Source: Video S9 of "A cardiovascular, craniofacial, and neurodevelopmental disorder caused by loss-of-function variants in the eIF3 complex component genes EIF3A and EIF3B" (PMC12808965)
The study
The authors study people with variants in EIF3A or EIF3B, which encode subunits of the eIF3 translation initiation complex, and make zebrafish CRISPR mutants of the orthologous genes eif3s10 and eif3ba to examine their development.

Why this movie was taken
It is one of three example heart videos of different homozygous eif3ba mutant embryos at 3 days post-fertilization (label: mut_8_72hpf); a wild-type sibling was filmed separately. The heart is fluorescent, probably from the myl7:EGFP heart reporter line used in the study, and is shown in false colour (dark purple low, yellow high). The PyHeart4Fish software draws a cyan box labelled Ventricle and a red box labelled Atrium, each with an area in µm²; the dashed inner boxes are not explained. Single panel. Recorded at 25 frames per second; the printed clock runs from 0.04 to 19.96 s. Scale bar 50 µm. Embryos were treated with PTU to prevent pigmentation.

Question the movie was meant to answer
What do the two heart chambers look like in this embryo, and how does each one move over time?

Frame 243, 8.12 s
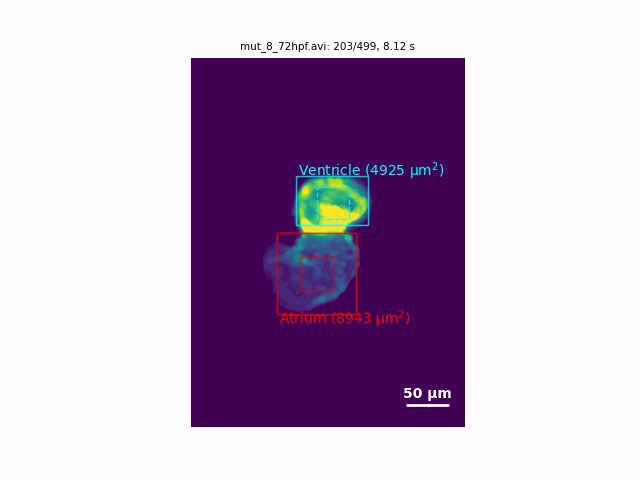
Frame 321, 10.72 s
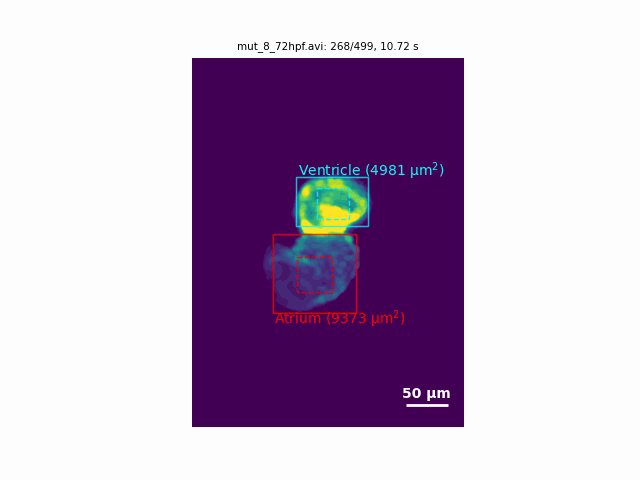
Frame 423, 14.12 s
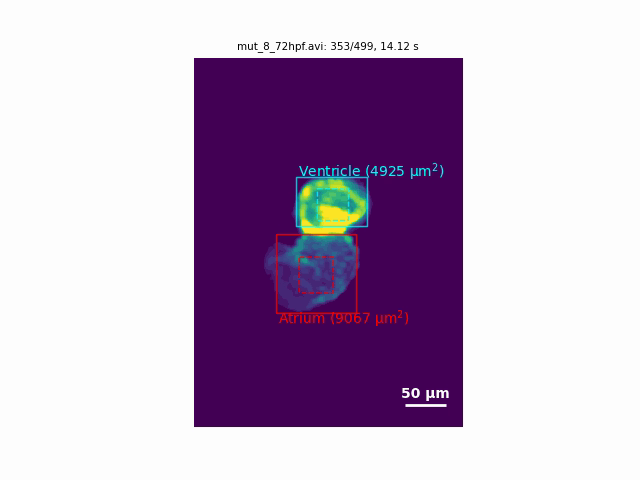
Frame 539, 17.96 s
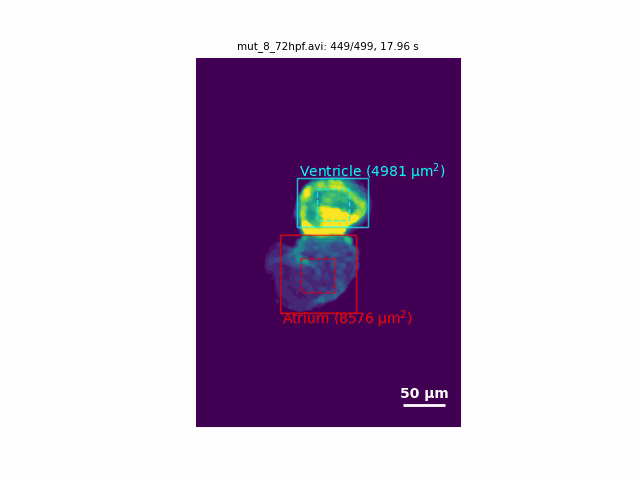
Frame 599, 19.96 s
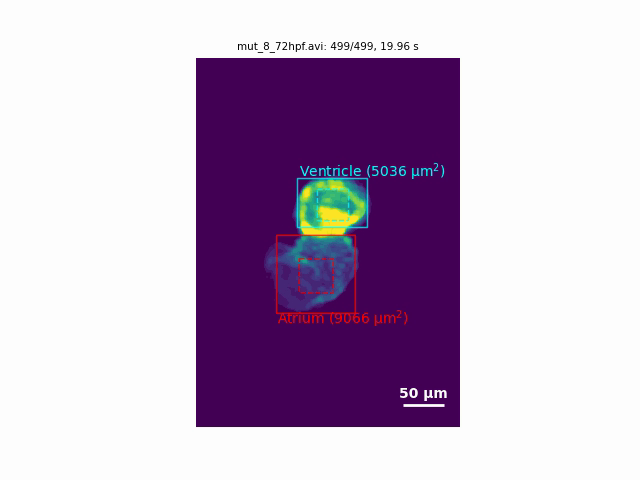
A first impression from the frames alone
Whole-atrium pauses appear late in a previously steady slow rhythm. Seen in frames and timed in the notes: the first twelve beats come every 1.08 to 1.24 s. One interval is then 1.56 s (13.08 to 14.64 s), the next three are 1.12 to 1.24 s, and no beat follows the one at 18.24 s for at least 1.72 s. The atrium itself rests, so the ventricle is not dropping beats. Inference: 1.56 s is about 1.35 normal cycles, which fits one delayed pacemaker discharge or a shift of pacemaker site better than a single blocked impulse. The final pause is cut off by the end of the movie, so it could be block, arrest or progressive slowing. A background of slow rate plus pauses resembles a sinus-node-type defect, which the background does not mention. Anaesthetic, temperature or light exposure could do the same.

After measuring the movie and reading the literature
Mutant fish heart pauses: real, already plotted
In this mutant zebrafish embryo the slow heart has one beat that comes late and then a second stop that runs to the end of the film, with both chambers still each time, and the paper has already described such pauses and plotted what matches this recording.

What cannot be tested comes first: no movie here records pacemaker cells or voltage, so the cause of these pauses is open. The pauses themselves are real, and the paper already shows them.

This three-day-old eif3ba mutant heart beats about 51 times a minute. In fixed windows independent of the software boxes I found sixteen atrial beats. Fourteen of the fifteen intervals average 1.16 s with a spread of 0.06 s; one lasts 1.59 s (13.06 to 14.65 s), 7.7 standard deviations out. After the beat at 18.26 s nothing follows for the remaining 1.70 s. In both gaps the inflow side and atrial body move no more than in ordinary diastole, whereas all sixteen beats stand clear of it. The ventricle empties after sixteen of sixteen atrial beats, so it drops none. A window on the canal was too noisy to use. Repeated file frames are a regular one in six.

The 'late' emphasis is weaker. Rhythm returns after the first gap, atrial shortening is unchanged, and the last gap is cut off when barely longer than the first. Another eif3ba mutant (mmc13) pauses for 1.24 and 1.32 s against a usual 0.72 s, early and midway, then beats on. The third eif3ba film (mmc12) and the inferred eif3s10 mutant (mmc9) do not pause, nor do two wild types (mmc10; mmc6). So the count is two of three eif3ba mutants and none of two wild types.

Three closed pauses last 1.37, 1.72 and 1.83 cycles. That suits delayed discharge better than one impulse lost from a steady pacemaker, but exit block with gradual delay or a reset pacemaker also fits. A shift of pacemaker site is below the frame rate. Ill health and recording conditions remain: the Methods do not give anaesthetic or temperature for these films.

Figure 4E settles novelty. Its third eif3ba mutant trace at 3 dpf agrees with all sixteen beats, the gap and the flat end; its first agrees with mmc13. The text reports 'prolonged pauses between beats' and suggests a conduction system defect. Fig. S7 has no rhythm data. Nearest outside paper opened: zebrafish isl1 mutants, whose hearts stop for 10-20 s; a review reports sinus pauses after hcn4 knockdown. What is left is only the pacemaker-specific reading, untested.

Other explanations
1. Cause is general ill health or recording conditions (light, temperature, anaesthetic, vagal tone), acting on the same site: about 25%. For: mutants are oedematous and dead by 5 dpf; Methods mention tricaine for still images and do not give anaesthetic or temperature for the heart-rate films. Against: 2 of 2 wild-type films are regular, though matched handling is not documented; mannitol did not correct the stretched heart shape (eif3s10-/- shown, Fig. S7C), but rhythm was not tested there.
2. Electrical premature impulse without contraction, resetting the pacemaker: about 8%. For: pauses under 2 cycles. Against: no motion above diastole in the gaps; a silent event cannot be seen.
3. AV block: rejected; the atrium rests and the ventricle follows 16 of 16 beats.
4. Splice, repeated frames, drift or box error: about 1%. Repeats are one in six, boxes were not used, and the authors' trace has the same gaps.
5. Progressive slowing or arrest at the end: untestable; only 1.70 s is seen. The last three closed intervals average 1.20 s against 1.14 s for the first eleven, a small change that is not evidence of arrest.

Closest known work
PMC12808965 (source, opened): same gene, same pauses, very probably the same recording. Left over: only interval lengths in cycles and the pacemaker-specific wording.
PMC3473062 (opened): zebrafish isl1 mutants, slow irregular beat; at 3-4 dpf sinus block with neither chamber contracting for 10-20 s. Same kind of event; different gene, far longer stops, normally looped hearts.
PMC7914448 (review, opened): says hcn4 knockdown in zebrafish gives bradycardia and sinus pauses. Original not opened.
PMC10126419 (opened): pyHeart4Fish; advises confirming arrhythmia type by hand.
PMC3597335, PMC9642998 (not opened, search result only): shox2 bradycardia; Dnajb6 as a sick sinus gene.

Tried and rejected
Hidden inflow or atrial motion in the gaps: none above ordinary diastole. The same check in mmc13: inflow motion 1.1 and 2.5 in its two gaps, film median 4.2; atrium 2.3 and 6.5, median 8.3. Activation-order shift after the pause: below frame rate. Fading contraction: stable. Pause of exactly two cycles: not met in 3 of 3 closed pauses, though two are near. Canal window: diastole overlaps beats, discarded. First component for mmc9 mixed chambers; second gave a clean rhythm. Literature search for eIF3 and zebrafish heart rhythm returned only the source paper. A search for the reggae/kcnh2 sinoatrial block mutant found no zebrafish paper, so that lead stays unchecked.

